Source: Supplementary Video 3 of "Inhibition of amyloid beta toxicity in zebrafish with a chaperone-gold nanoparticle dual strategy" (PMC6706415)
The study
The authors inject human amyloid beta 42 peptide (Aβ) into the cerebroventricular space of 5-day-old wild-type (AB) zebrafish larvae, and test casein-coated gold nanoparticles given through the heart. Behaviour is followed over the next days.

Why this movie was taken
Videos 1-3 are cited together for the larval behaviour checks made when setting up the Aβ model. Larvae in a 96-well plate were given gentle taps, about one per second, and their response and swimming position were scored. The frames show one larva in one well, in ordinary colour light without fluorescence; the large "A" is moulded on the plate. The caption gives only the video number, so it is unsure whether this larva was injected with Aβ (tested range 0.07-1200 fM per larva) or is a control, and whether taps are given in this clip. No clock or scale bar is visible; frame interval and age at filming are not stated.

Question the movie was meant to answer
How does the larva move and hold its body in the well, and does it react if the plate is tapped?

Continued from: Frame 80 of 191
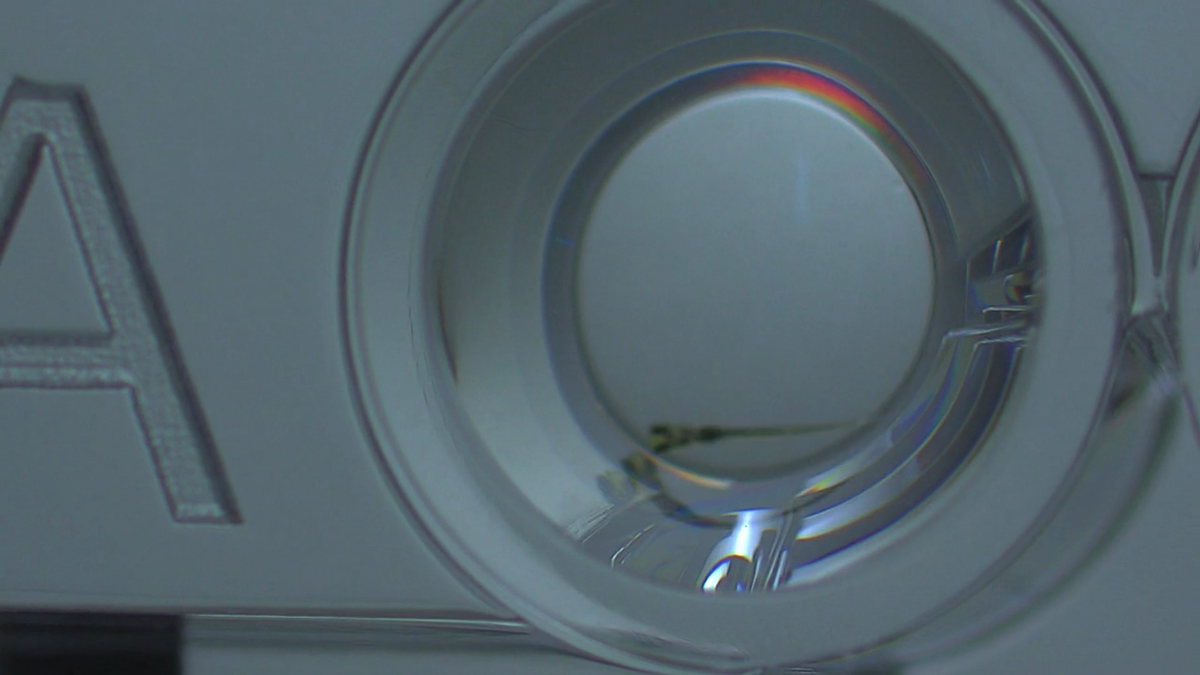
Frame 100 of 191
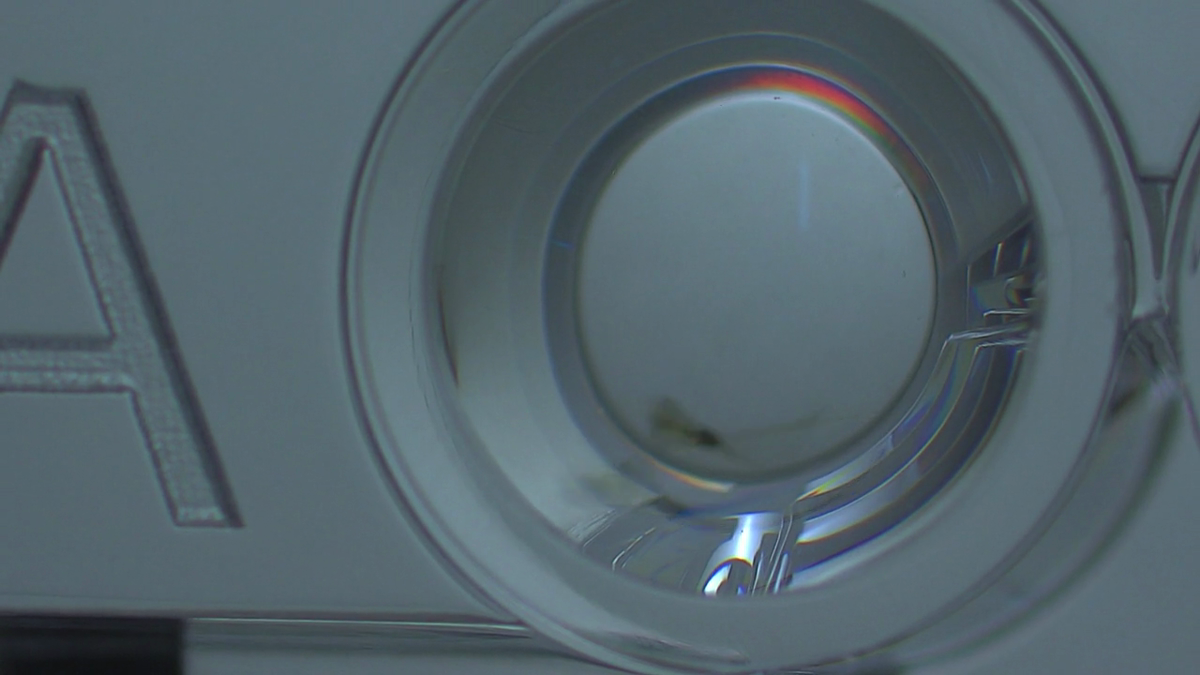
The larva recovers from its escape, rests, and then abruptly starts a new turn. After the jolt-evoked reversal its tail swings only a few degrees as it settles. Head and trunk then hold still, nearly straight, with both eyes visible, so spinal drive shut off cleanly and upright posture was regained. Although motionless, the larva stays soft while the letter and wall marks are as sharp as before the jolt. It therefore rests at a different depth than before, probably deeper: the escape carried it vertically as well as turning it.

At the end, the head and swim-bladder region blur and swing roughly 30-40 degrees inward, bringing the head round toward a line along the curved wall, while a faint tail trace stays close to its resting line. The front of the body is therefore turning before, or more than, the tail, which fits one-sided contraction of the trunk muscle, probably driven by hindbrain turning or escape neurons. This hints at an early C-like bend, but the trace could be the tail's earlier position within the same exposure.

The plate stays sharp, unlike at the earlier jolt, so a spontaneous turn fits; a weak or just-missed tap remains possible.

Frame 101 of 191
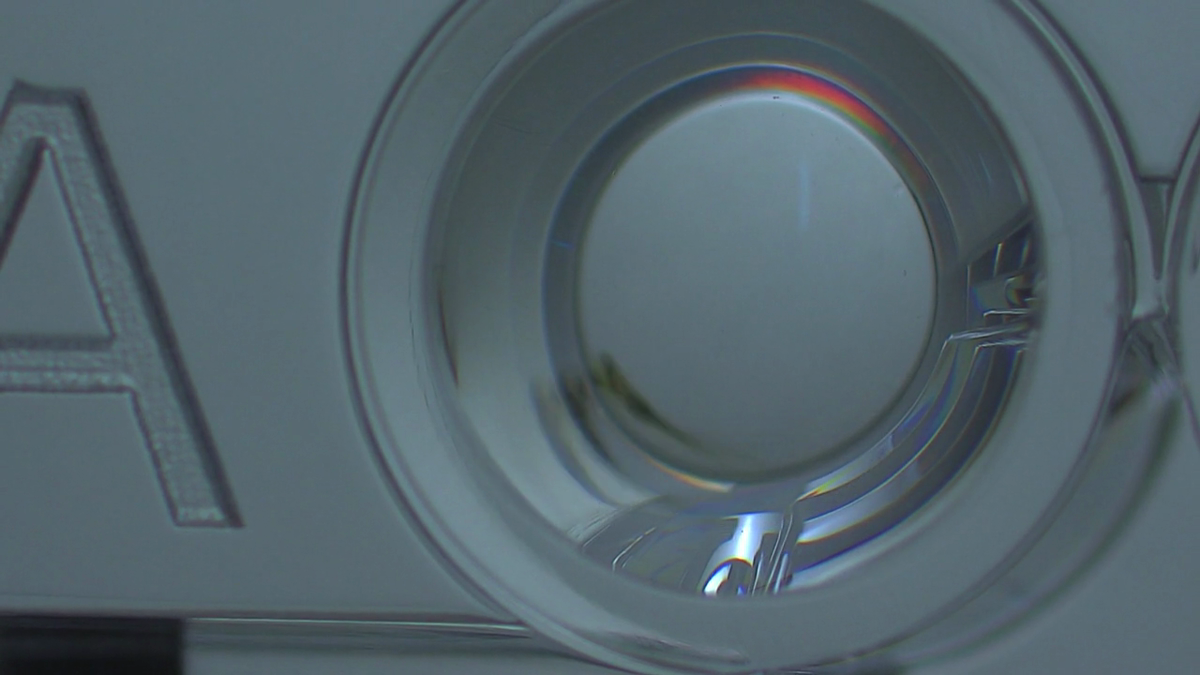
The larva turns its steering bend into forward swimming: its head advances about a third of a body length in one frame step and its heading rotates roughly another 15-20 degrees. The head and trunk streak mainly along the body axis, so the animal is now being propelled rather than simply pivoting. The head ends beside the wall, so the turn serves to follow the wall's curve.

The tail, earlier traced on the side toward the well centre, now trails faintly along the wall side. That fits a bend to one side followed by a return stroke, as left and right trunk muscles probably contract in turn under spinal rhythm-generating circuits. One tail trace per frame cannot show the full beat cycle.

The plate stays sharp and in place, and the moderate turn is far smaller than the jolt-evoked reversal, so a spontaneous routine turn is now favoured, though a missed weak tap remains possible. The smeared head does not let posture be judged.

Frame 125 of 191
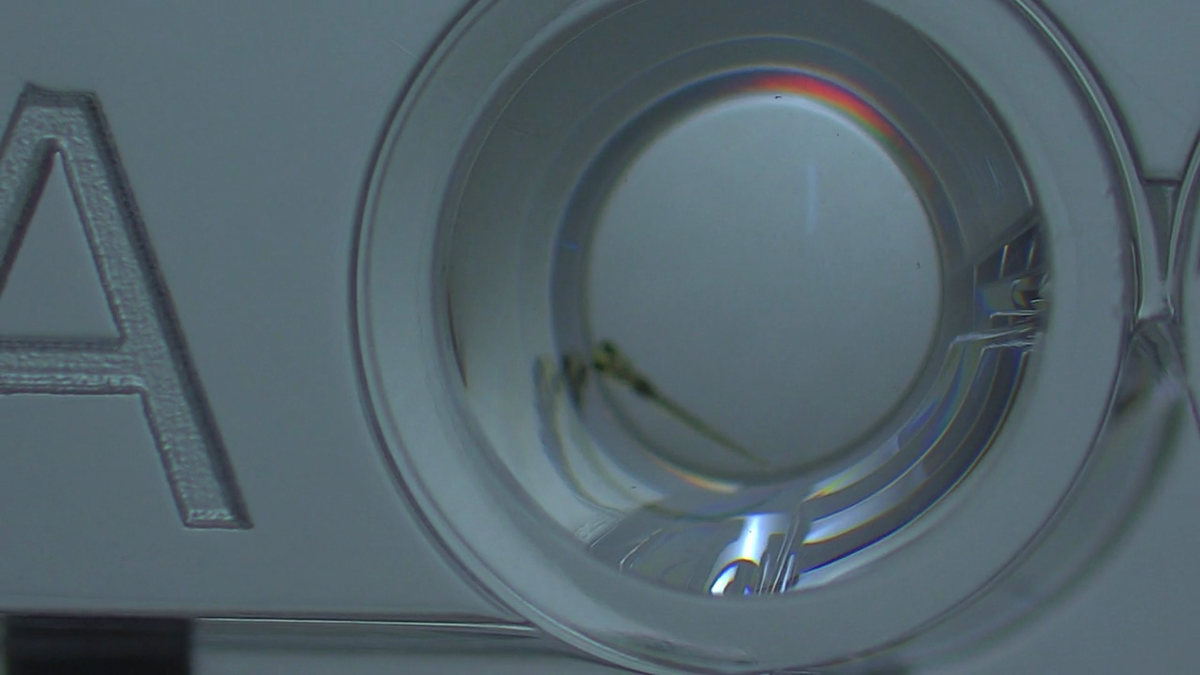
The larva ends its wall-following bout and returns to a long rest, so its motor circuits again shut off cleanly. Within a few frames of the blurred swim, the head has settled at the wall, the tail has straightened behind it, and both eyes are visible again. The head advanced little beyond its last position, so this was a brief bout, with motor drive probably ending and drag absorbing the remaining speed. The larva then holds still, upright and nearly straight, while spinal swimming circuits are probably silent. It keeps the soft outline it has had since the jolt, so it has stayed at its new depth.

Late in the rest the plate image trembles by well under 1% of a body length, and the larva does not respond. At the end the letter slides and sharpens while the larva softens further without bending or turning. This pattern is refocusing toward the top of the plate, not a tap. It gives the larva no clear stimulus, so its stillness here is ordinary rest and not a failed response. That the larva blurs as focus rises also supports its lying deeper in the well.

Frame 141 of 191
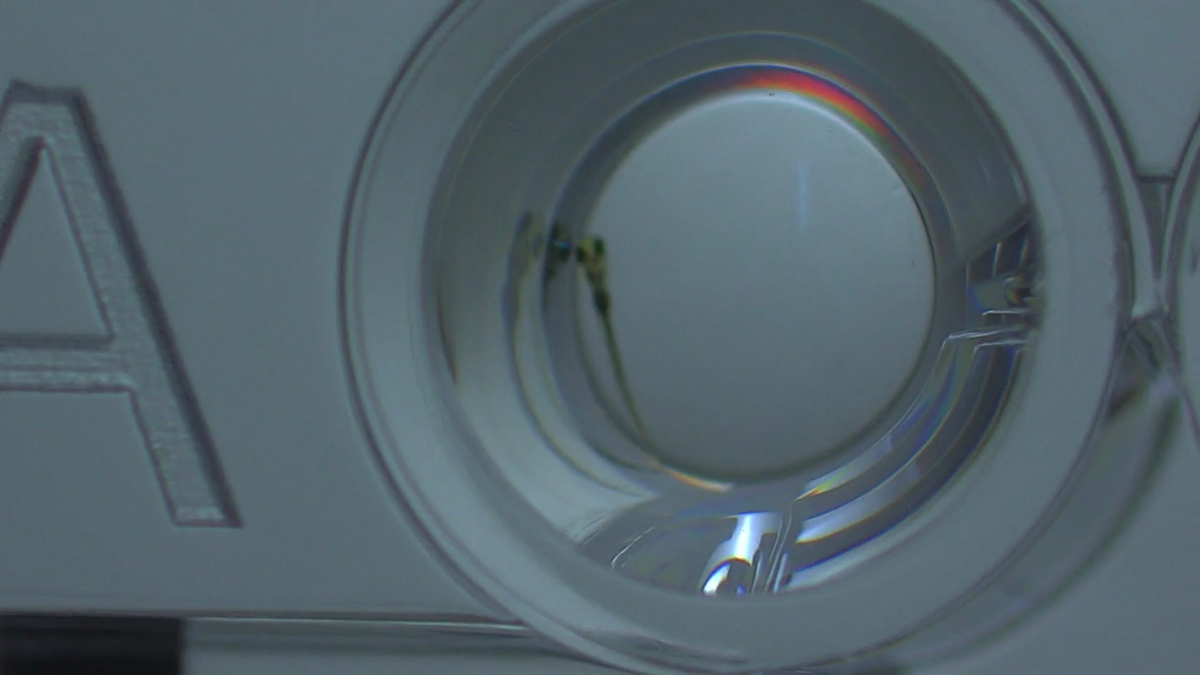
The larva rests, then makes another routine wall-following bout near the bottom of the well. Through the first part of the interval, the letter and the well's upper rim come into sharp focus while the larva grows softest, which places it far below them. Head and trunk keep their place in the well, so the slow sliding of the image is refocusing and not a stimulus.

The head then blurs while the tail is still close to its resting line, and within one further step the animal has swung round and is moving along the wall. It settles with its head a little under half a body length ahead, turned roughly 40 degrees. This closely resembles its earlier turns, which fits hindbrain steering neurons biasing the tail beats to one side. No smear of the plate accompanies it, so a spontaneous turn is favoured, although the moving focus could hide a very weak tap. The larva then rests nearly straight with both eyes visible, so motor shutdown and upright posture remain intact.

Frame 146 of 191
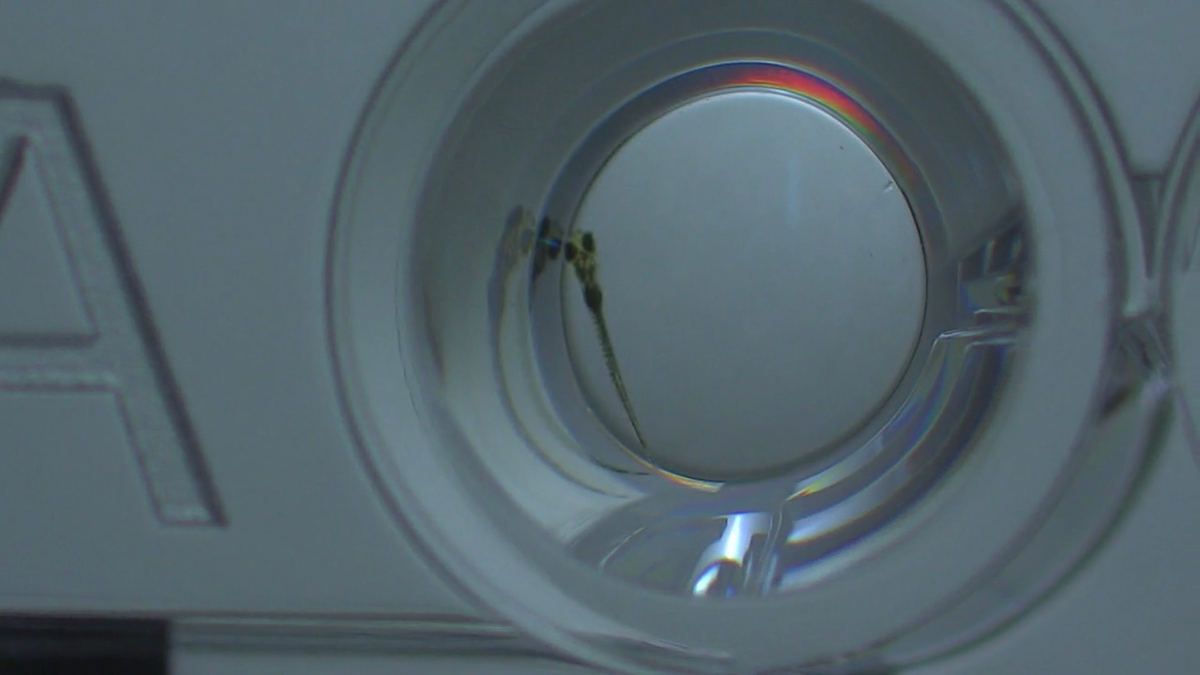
The larva simply rests between bouts, with its swimming circuits quiet and its posture steady. Head, trunk and tail keep their place relative to the curved wall, the body stays nearly straight and both eyes remain visible, so there is no turn, tail beat or marked roll. Swim-bladder buoyancy and vestibular control probably hold this posture with little visible muscle work.

The melanophores along the tail become distinct just as the edge of the well floor sharpens and the letter fades, so the focus is still moving down and the pigment cells themselves are not changing. The larva and the floor share a similar focus, so it is resting near the bottom. Before the jolt it was sharp while the floor edge was soft. The escape therefore probably included a dive, and the larva has stayed low since.

The slow drift of the picture belongs to this refocusing. No sharp jolt occurs, so this quiet spell is ordinary rest and does not test tap responsiveness.

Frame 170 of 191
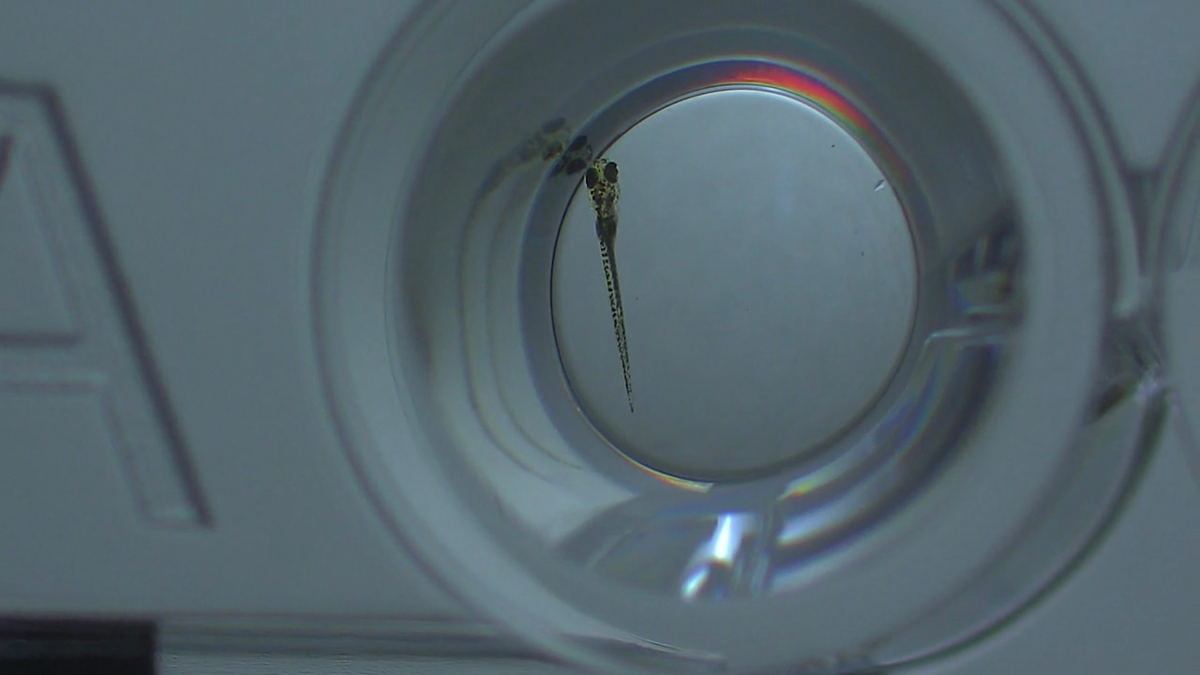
The larva ends its rest with a gentle wall-following bout, then stops again. Mid-bout, the tail dissolves into two faint, diverging traces behind the swim bladder. The head blurs too, while the swim-bladder region stays sharper. This fits a trunk pivoting near the swim bladder as the tail sweeps sideways and the head recoils. The two traces may mark opposite ends of a beat, as expected when left and right muscles contract alternately under spinal rhythm-generating circuits, although the trace nearer the wall could partly be the tail's resting position.

The animal settles about a third of a body length ahead, turned only about 10 degrees, so the hindbrain probably gave less turning drive than in its earlier 40-degree turns. The tail tip sharpens last, then the larva stays still, straight and with both eyes visible. The plate shows no sharp jolt, which favours a spontaneous bout; the small drift shared with the well afterwards is not swimming.

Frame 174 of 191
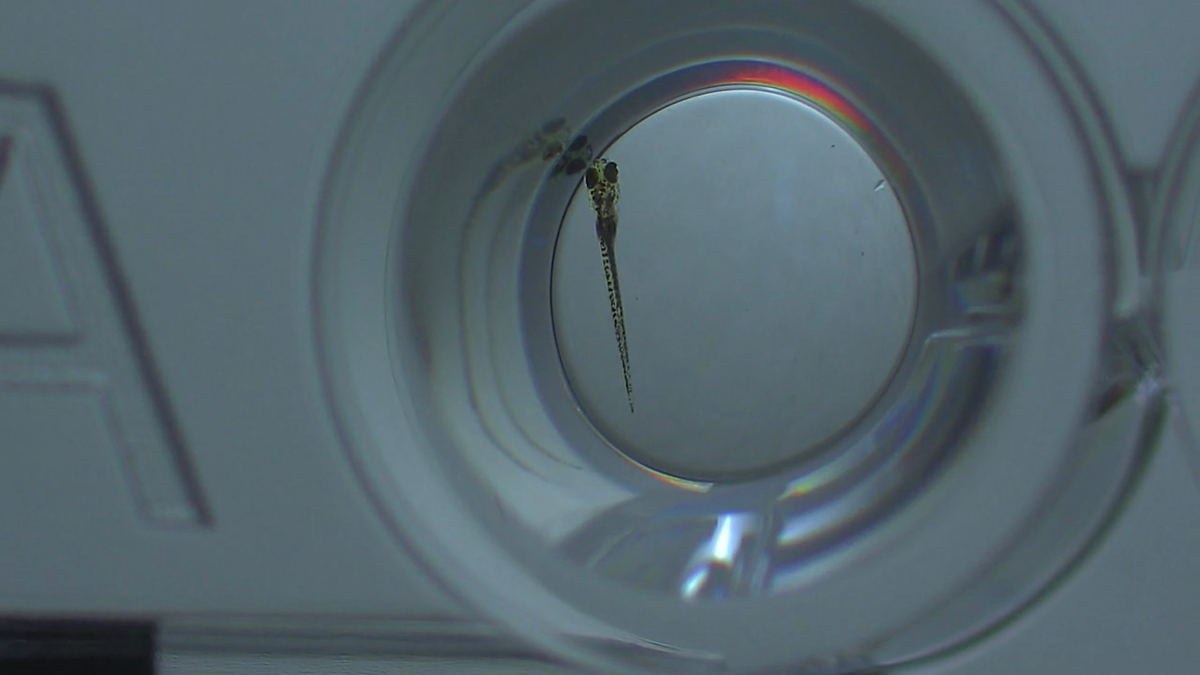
The larva stays at rest between bouts, with no visible motor output: head, trunk and tail tip all hold the same place beside the wall, and even the fine tail tip, the part most likely to blur during a beat, stays sharp. Spinal swimming circuits are therefore probably silent, and drag has long since absorbed the last bout's momentum.

The melanophores look denser along one edge of the front trunk than the other, so the body may be rolled by a small, steady angle, although oblique viewing or uneven pigment could give the same look. Both eyes remain visible and nothing drifts, so if there is a tilt it is stable, and balance is not being lost. The plate does not move, so this brief stillness is ordinary rest. It neither tests tap responsiveness nor bears on Aβ treatment.

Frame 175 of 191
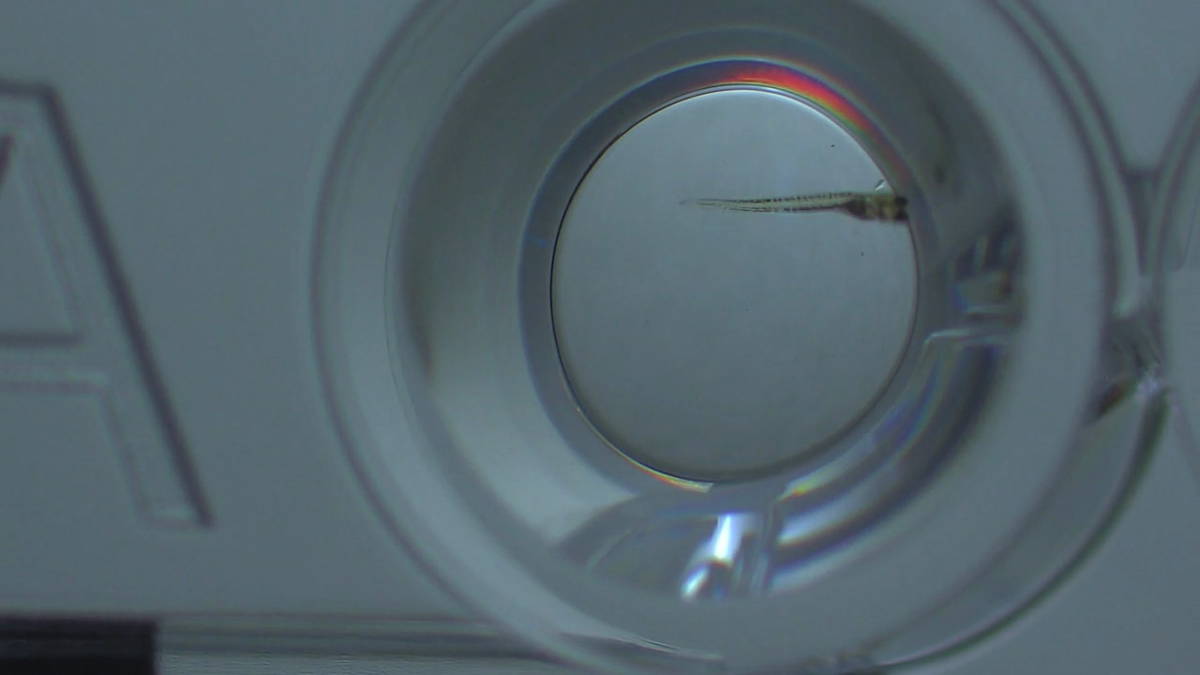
The larva makes a sharp turn and dashes across the well, the largest move since its jolt-evoked reversal. In one frame step its heading swings roughly 100 degrees and its head reaches the opposite wall, a little over one body length away. The new heading matches the direction of travel, so one strong turn followed by a forward burst is enough to explain the path. Powerful one-sided trunk contraction, then alternating tail beats, probably produced it. An edit or skipped time cannot be excluded, so no speed or latency can be read.

The plate stays sharp and in place, unlike at the clear jolt. A spontaneous escape-like turn is therefore possible, but a tap falling between frames is too.

The tail now shows two separated melanophore rows that converge toward a soft, split tip. These may be two tail positions within one beat, or the dorsal and ventral stripes of a larva rolled onto its side. The wall hides the eyes, so balance cannot yet be judged.

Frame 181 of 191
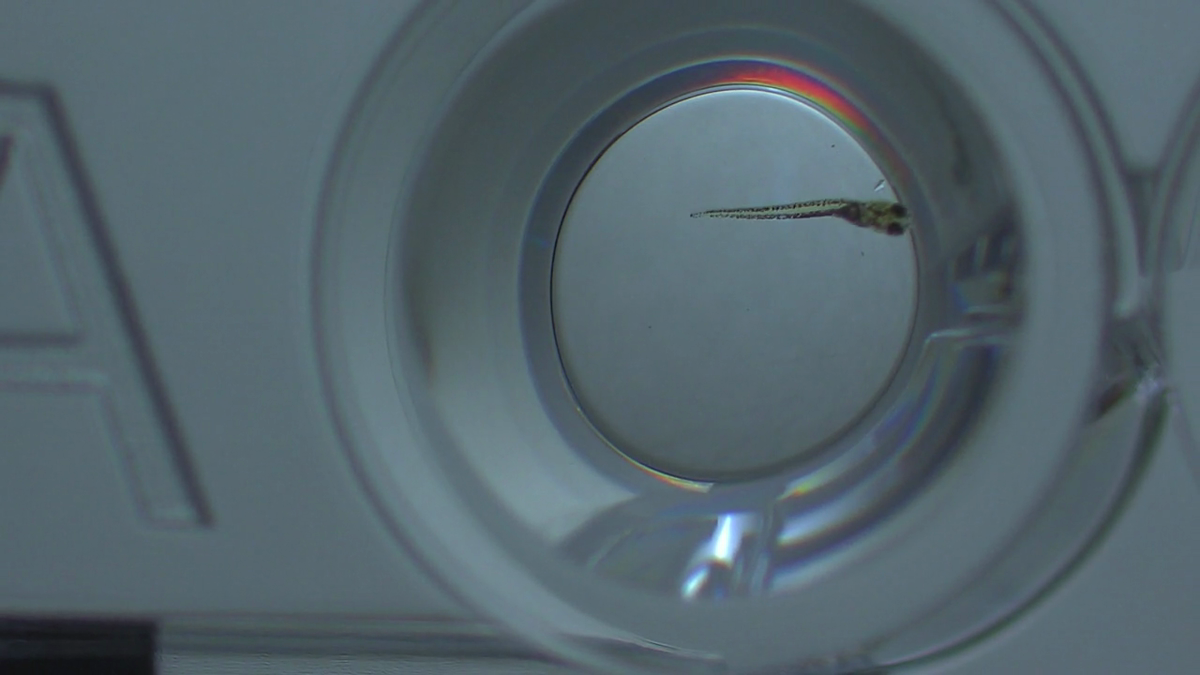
The larva ends its dash at the wall and comes to rest with a small bend that it holds. Over the first two frame steps the head swings slightly along the wall, leaving a bend of about 10 degrees near the swim bladder, where head and trunk meet the tail. The animal then turns by only a few degrees as a whole, tail and head together, while the bend stays the same to the end. So the trunk does not relax back to straight, and some muscle tone is probably being maintained.

The two melanophore rows stay sharp along a still tail, so they are real pigment stripes, not two positions within one beat as I allowed last time. They are probably the dorsal and ventral stripes, seen because the body is partly rolled. Both eyes reappear on either side of the head, which argues against lying fully on its side and suggests only a partial tilt, still uncorrected. In other work, roll-tilted larvae make a slight bend near the swim bladder toward the raised side, which shifts weight against buoyancy and turns them upright (PMC10006170). The held bend appears to point to the raised side, so it may be this reflex, though wall contact could also bend the body. The plate shows no jolt, so this quiet spell does not test tap responsiveness.

